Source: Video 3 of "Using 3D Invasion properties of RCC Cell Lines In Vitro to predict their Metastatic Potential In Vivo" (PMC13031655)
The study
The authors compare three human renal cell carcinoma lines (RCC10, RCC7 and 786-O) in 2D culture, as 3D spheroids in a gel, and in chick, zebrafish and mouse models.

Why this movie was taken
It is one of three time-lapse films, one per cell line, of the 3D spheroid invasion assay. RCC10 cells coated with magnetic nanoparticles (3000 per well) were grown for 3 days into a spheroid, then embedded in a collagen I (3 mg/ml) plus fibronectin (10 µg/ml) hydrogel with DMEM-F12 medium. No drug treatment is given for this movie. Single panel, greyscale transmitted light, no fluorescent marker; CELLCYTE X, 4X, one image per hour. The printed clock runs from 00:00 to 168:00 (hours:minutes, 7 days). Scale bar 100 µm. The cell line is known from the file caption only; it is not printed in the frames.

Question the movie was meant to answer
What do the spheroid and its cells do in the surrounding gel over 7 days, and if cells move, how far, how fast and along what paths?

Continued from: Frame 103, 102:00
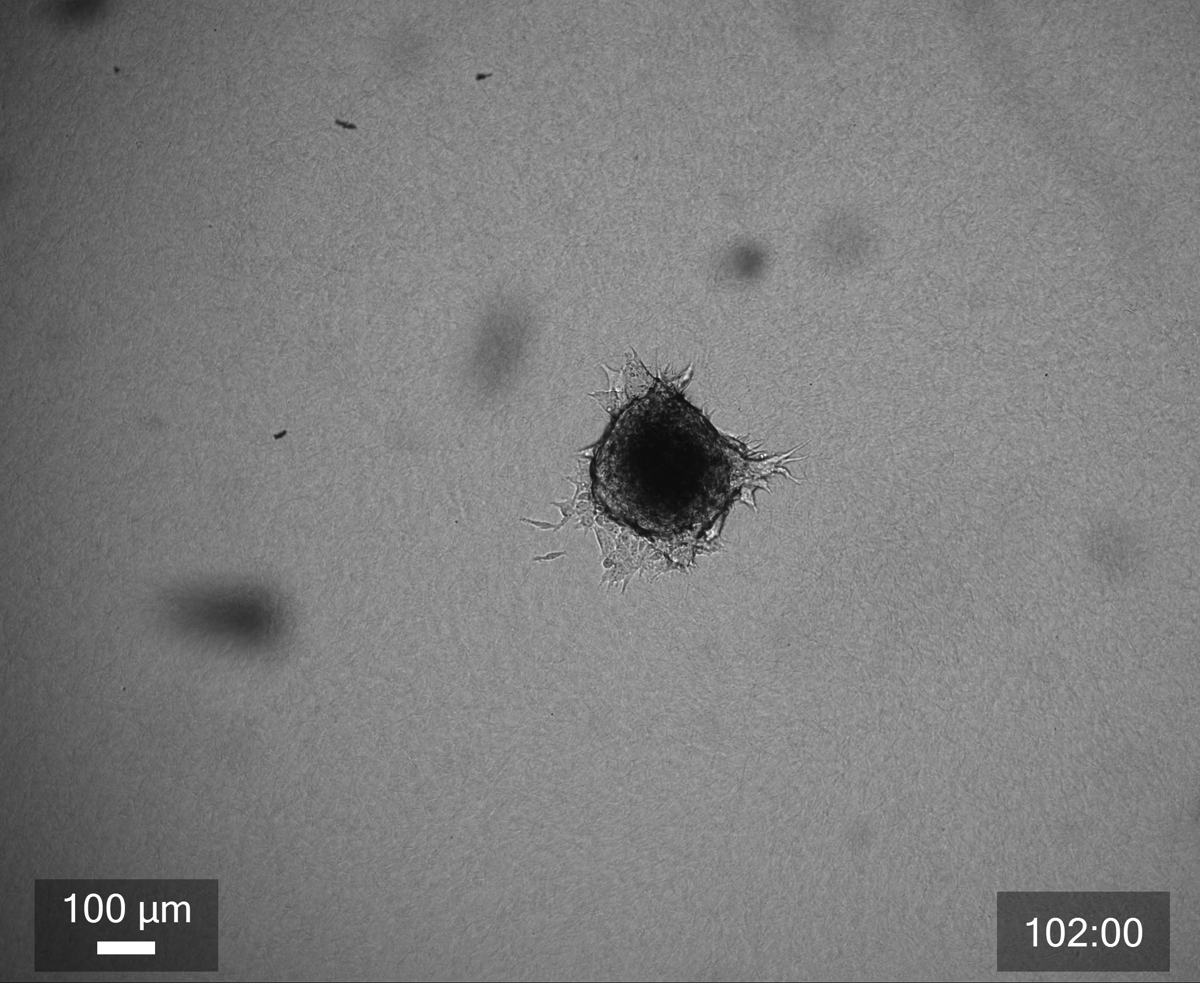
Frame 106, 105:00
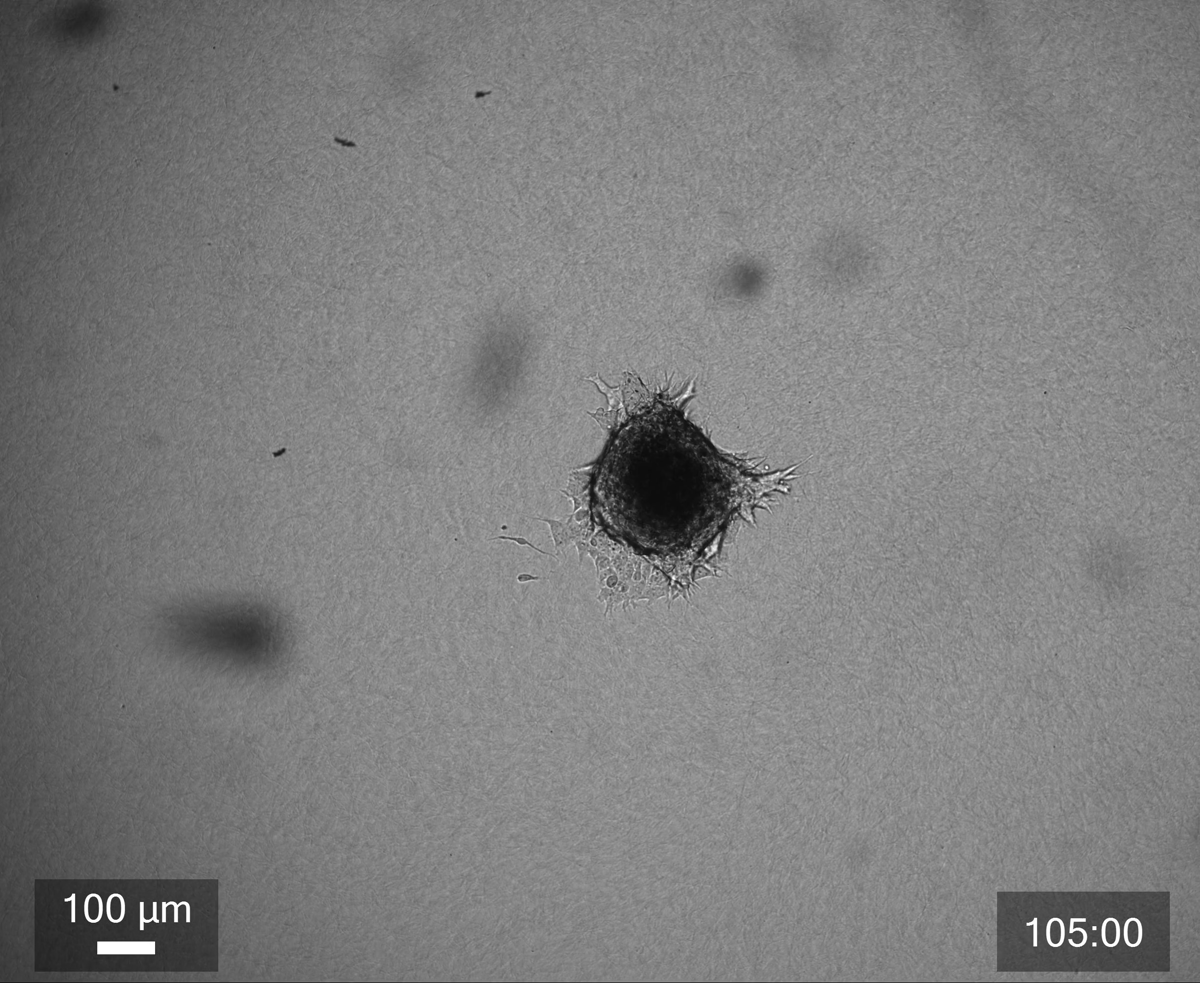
The RCC10 spheroid now has one cell migrating clearly on its own ahead of the multicellular margin, and a second that breaks away only briefly. Relative to specks in the gel, the first cell moves about 35-40 µm farther away in three hours, mostly in the first two. Its spindle compacts into a rounded body by 104:00, then re-elongates into a teardrop with its narrow tail toward the spheroid. This fits cycles of adhesion, actomyosin contraction and rear release, possibly with squeezing through collagen pores.

The neighbouring process proves to be a second cell: it shortens and separates at 103:00, with a clear gap behind it, and forks at 104:00. By 105:00 it has stretched to about 110 µm, its front roughly 160 µm from the rim but its thin tail reaching back to the edge of the lower-flank group. The fork may be competing protrusions resolved into one direction, and the tail suggests that contact with the neighbours was regained or never quite lost. A small dark dot beside it could be a fragment or debris.

Behind them, the lower-flank cells remain a thin, webbed group, while the opposite fan makes no net advance. The main body is unchanged, so release involves few cells from one region.

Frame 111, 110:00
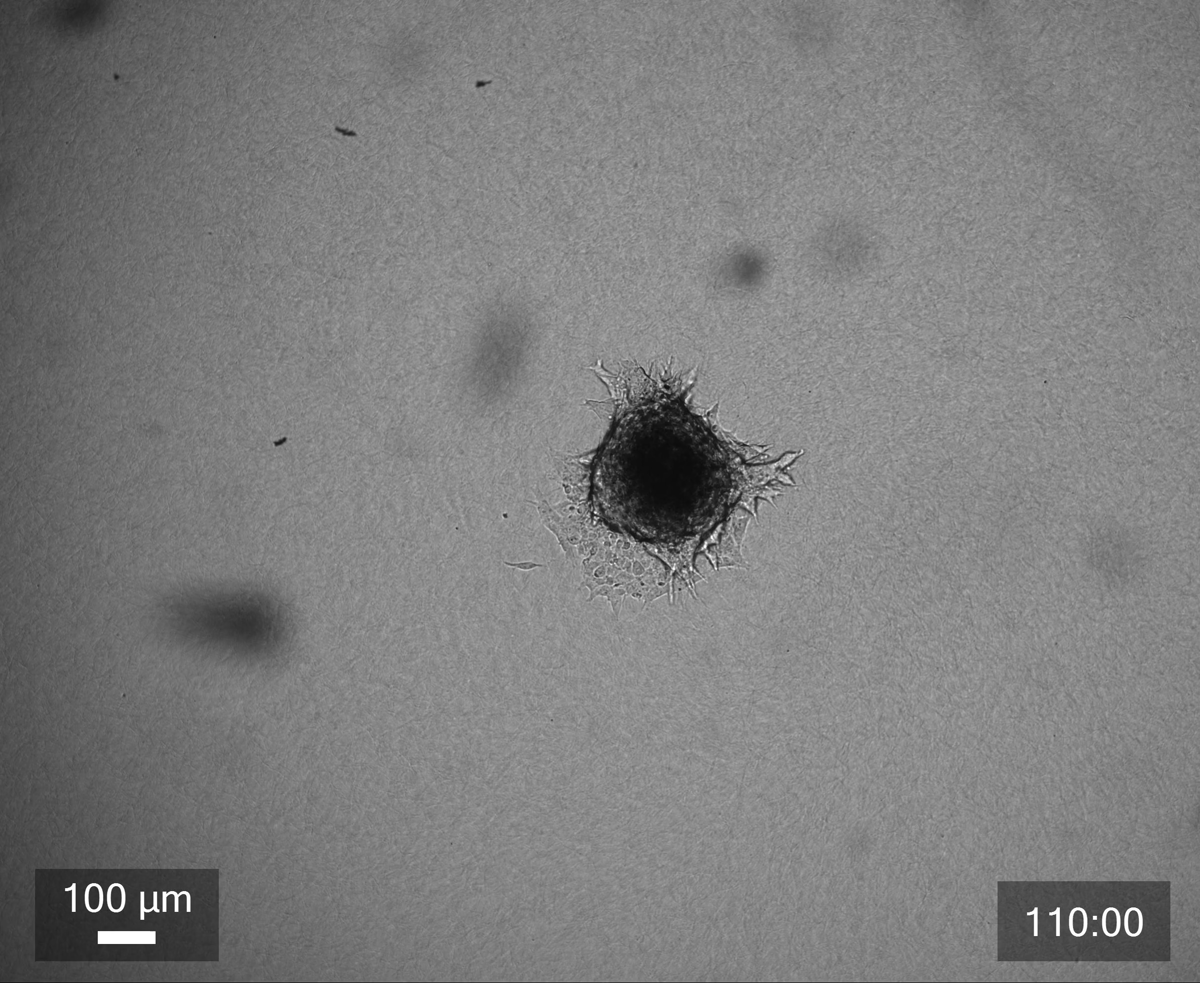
The RCC10 cells shift from single-cell escape toward collective spreading, and both escapees lose ground. The second cell, stretched to over 100 µm at 105:00-106:00 with its tail at the lower-flank group, shortens towards the spheroid by 107:00 and by 108:00 can no longer be told apart from that group. Its front probably lost adhesion while its rear stayed anchored to neighbours, so tension drew it back.

The first cell stays free but makes almost no net progress. It rounds up and moves about 18 µm back toward the spheroid by 108:00, then stretches into a spindle about 65-70 µm long that leaves its centre only about 5 µm beyond where it started. Rounding with backward movement, then elongation in place, fits detachment and renewed gripping rather than steady migration. The dark dot is immobile, so is probably debris or a shed fragment.

Behind them, the lower-flank cells fill their gaps to form a thin, cobblestone-like sheet, suggesting retained cell-cell contact. Such flatness could mean spreading along a gel or plate interface rather than through collagen. The opposite fan gains about 10 µm at most, and the main body is unchanged.

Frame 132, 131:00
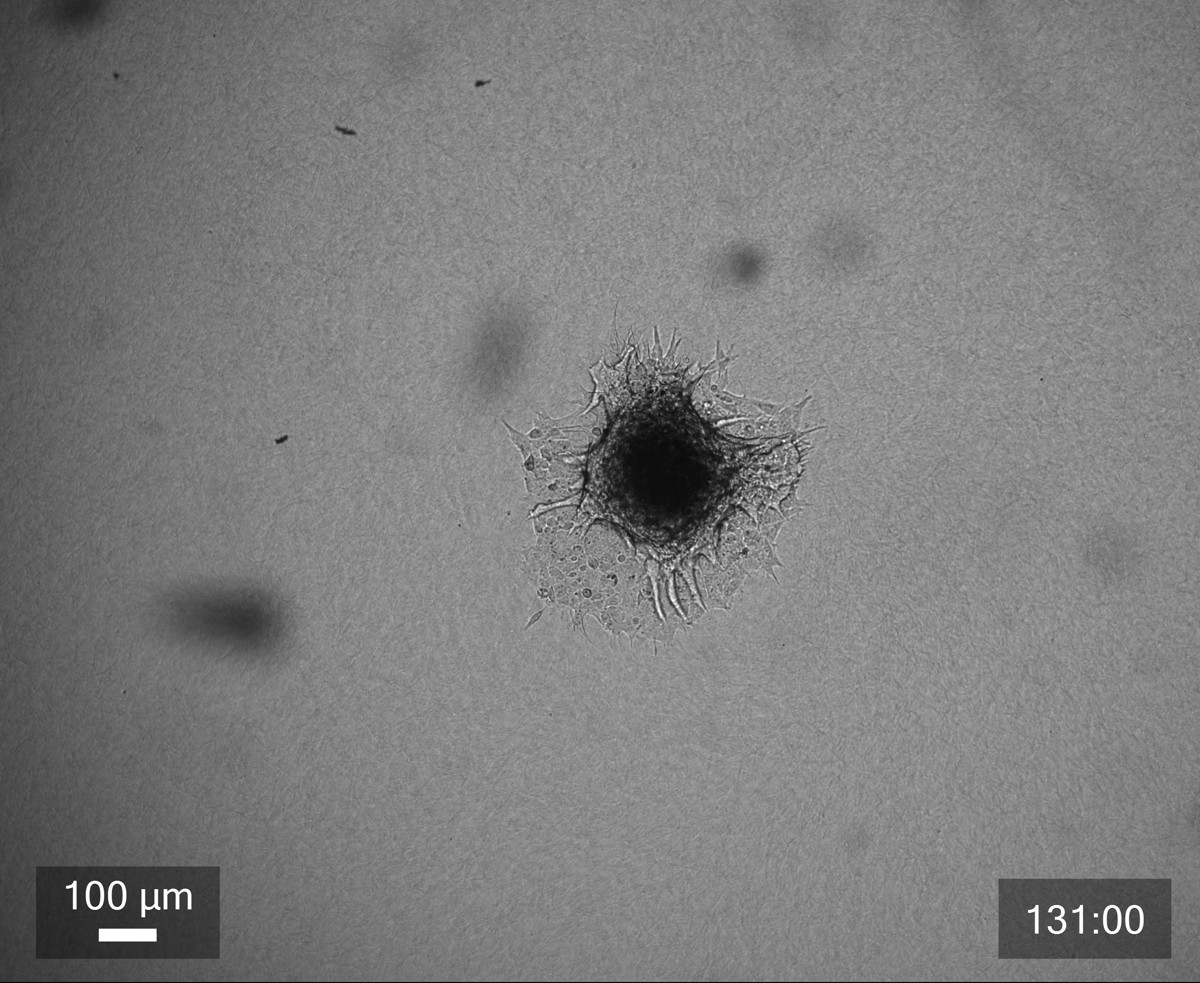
The RCC10 cells now invade mainly as a nearly continuous skirt around the spheroid. The lower sheet advances about 60 µm in 21 hours, roughly 3 µm/h. The formerly sparse flank beside it fills between 114:00 and 124:00, and cells begin to fill the notch between the opposite fan and upper pole by 128:00 to 131:00, though its outer part is still open. The whole colony widens from about 420 to 550 µm.

Single-cell escape again proves temporary. The free cell is joined to the lower sheet by a long thin process from 111:00 to 114:00, lies briefly separate at 115:00-116:00, and merges with the edge by 117:00-119:00. Another spindle leaves near the upper pole by 120:00, trails a thin tail at 124:00, and is met by spreading cells by 128:00. Retained cell-cell contact probably favours this, with proliferation possibly supplying cells.

Thick, straight straps now cross the thin skirt, especially at the lower pole, where a single strap at 110:00 has become three. They are probably elongated cells or bundles under actomyosin tension. Fibres in the surrounding gel have by now been drawn about 8 µm toward the spheroid, which supports strong collective traction without linking it to the straps. Dark rounded bodies in the sheet could be dividing, dying or nanoparticle-rich cells.

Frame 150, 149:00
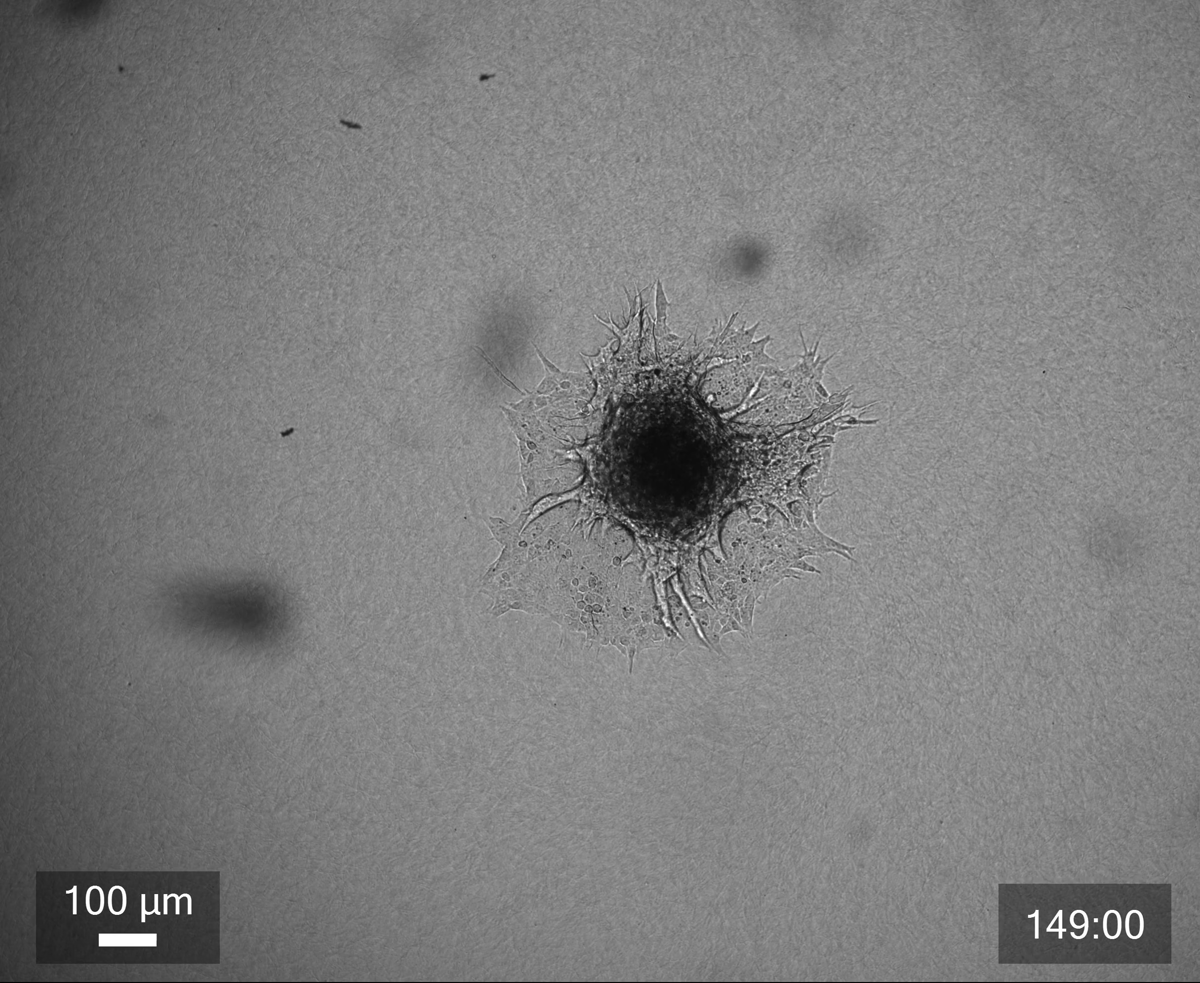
The RCC10 cells keep invading as one attached collective, and leading cells at its edge are now reaching farther than the sheet between them. The colony widens from about 550 to 680 µm. Relative to specks in the gel, the opposite fan's tip and the edge of the lower sheet advance about 70 to 80 µm in 18 hours, roughly 4 µm/h. The upper pole peaks at about 144:00, some 60 to 80 µm farther out, then slips back slightly, so progress remains local and intermittent.

A forked process beside the upper pole is joined to the fan by thin webbing by 146:00 to 149:00, closing most of the notch there and suggesting that leaders extend first and neighbours fill in behind. On another flank, a thread nearly 100 µm long grows from a rounded cell at the sheet's edge at about 145:00. It looks separate from the edge at 147:00-148:00 and touches it again at 149:00, so it is probably a single stretched cell that is loosely attached.

The straps at the lower pole lengthen with the margin, consistent with cells or bundles under tension, and the gel fibres outside the colony have now been drawn in by about 10 µm. The sheet beside the straps flattens and shows fewer distinct rounded cells, apart from a dark cluster of uncertain fate. The body persists, rounder in outline.

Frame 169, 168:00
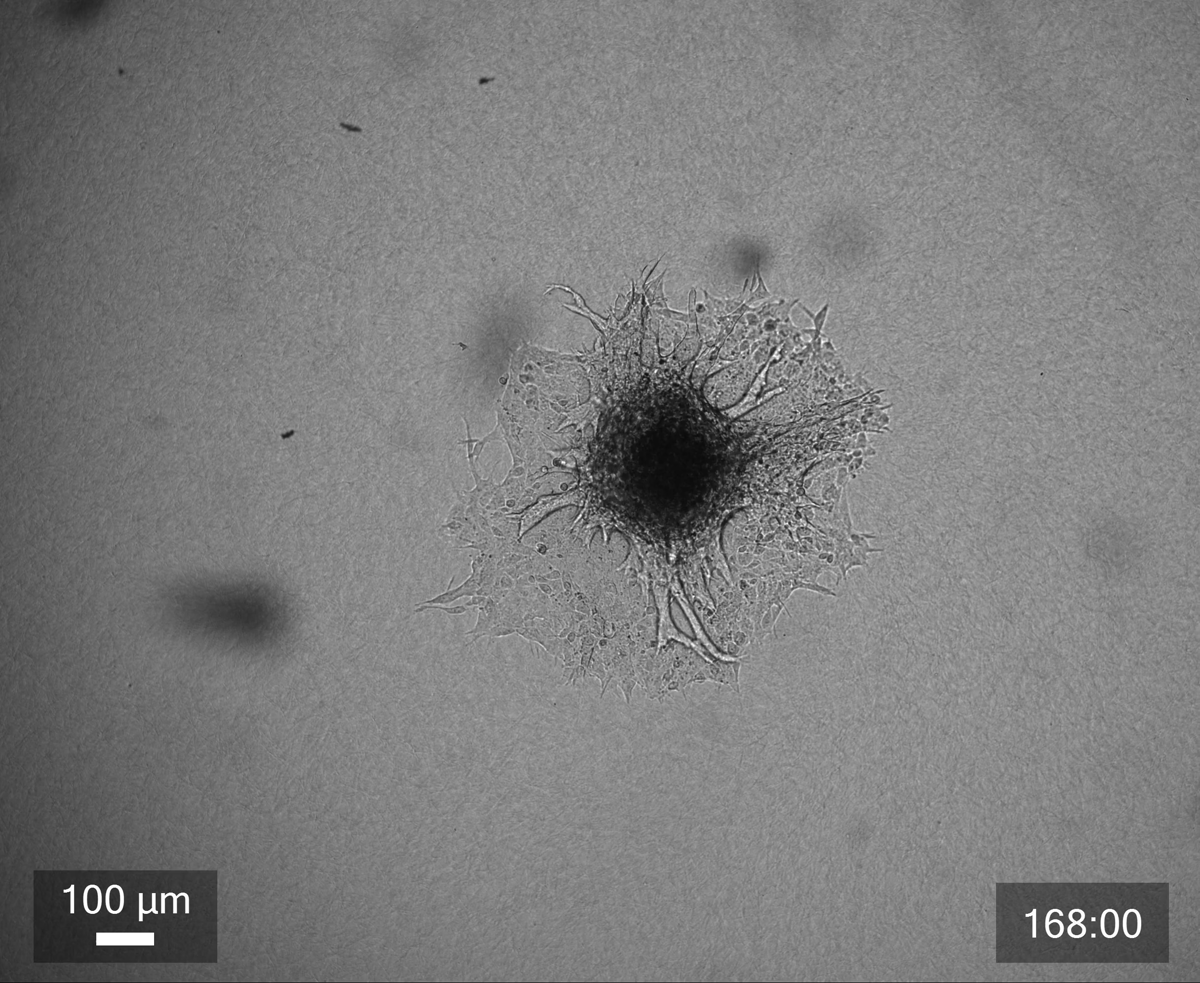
The RCC10 cells end the week still invading mainly as an attached collective, about 820 by 770 µm tip to tip. The lower-flank sheet leads, sending a tapered, multicellular-looking prong about 115 µm farther in 19 hours (6 µm/h) to some 370 µm from the body. The lower and upper edges gain only about 45-50 µm.

The opposite fan's leader advances about 65-80 µm by 158:00-160:00, then loses more than half of that by 163:00, probably as adhesion fails and actomyosin contracts. The sheet behind it nevertheless advances about 60-70 µm, so the flank gains ground as followers fill in. The long thread parts at 158:00 into an outer and an inner body, is bridged again at 163:00-165:00, and ends with the inner part rounded against the advancing sheet and a small remnant left outside. This fits one stretched cell retracting into the collective.

At the lower pole, the straps thicken and connect at their outer ends, consistent with a tensioned multicellular framework; gel fibres outside the colony now lie about 11 µm closer in than on the second day. More rounded, dark cells appear from about 158:00, especially on the upper and opposite flanks, but division, death and nanoparticle load look alike here. The body does not measurably shrink, so proliferation may help supply the sheet.

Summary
RCC10 cells begin as a cohesive spheroid about 240 µm across and leave it mainly as a connected collective. For roughly a day cohesion prevails: surface bodies bud or round up, but none invades. From 25:00-27:00, cells on the lower flank and at the upper pole extend and withdraw tapered protrusions, one reaching 70-80 µm at 42:00 before collapsing within an hour or two. This probably reflects cycles of actin-driven extension, integrin adhesion and actomyosin contraction. By 78:00 much of the rim is growing out. A strand on the lower flank advances by 83:00 but is absorbed into a webbed group by 94:00. A few cells appear to escape between 101:00 and about 120:00, but they turn back or are rejoined by the spreading margin.

From about 110:00 a thin, cobblestone-like sheet grows out, becoming a nearly continuous skirt by 131:00-149:00, with leading cells ahead of it and thick straps through it. By 168:00 the colony spans about 820 by 770 µm around a persistent body, so proliferation may supply cells.

The cells also pull on their matrix. Gel fibres near the spheroid hardly move between 16:00 and 30:00, then shift inward from all sides by about 1.5 µm at 58:00, 3 µm at 78:00 and 8 µm at 131:00, and by about 11 µm outside the colony at the end. Early on the shift fades with distance from the spheroid, as expected of traction (compare PMC7192581). Proteolysis, adhesion and the force-bearing structures are inferred, not seen.

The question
The movie clearly shows that this RCC10 spheroid invades, late and mostly collectively: compare 10:00, 78:00, 105:00 and 168:00. The farthest prong ends about 370 µm from the body. The sheet and its leaders advance at roughly 3-6 µm/h, with pauses and retractions. The early strand reaches about 8 µm/h, and one apparently free cell averages about 12-13 µm/h over three hours before losing ground. Paths are broadly radial but uneven between sites. In the companion films of the same assay, RCC7 and 786-O scatter many free cells and draw in the gel earlier, so the scarcity of free RCC10 cells is unlikely to be a limit of the imaging.

The answer on individual paths is only partial: few cells separate, fine tethers may be missed, and hourly images in one plane hide depth and detail. One untreated spheroid per line cannot show variability, or any effect of nanoparticles or matrix.

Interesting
First, apparent escapees return to or are met by the sheet (105:00-108:00, 111:00-119:00, 128:00, 158:00-168:00). Retained adhesion or contact-guided recapture could explain this; confidence is moderate. Mosaic nuclear labelling, faster confocal imaging and cadherin blocking would test it.

Second, thick straps cross a flat sheet and join at their outer ends (131:00-168:00) while the gel is drawn inward. The straps may be multicellular cables under tension, while the sheet's flatness suggests spreading along a gel or plate interface rather than through collagen. The structures and the gel movement are clear, the link between them uncertain. Confocal depth stacks, collagen reflection imaging, actin staining, laser cutting and myosin inhibition would help.

Third, sustained outgrowth starts after a long lag of failed probing, at different times around the rim, and gel pulling builds up over the same period, yet the body does not visibly shrink. Slow build-up of traction, local matrix conditioning or leader-cell differences could set the timing, with division replacing emigrants; confidence is low. Replicate spheroids, myosin and protease inhibition, preconditioned gel, and division and death reporters could separate these.

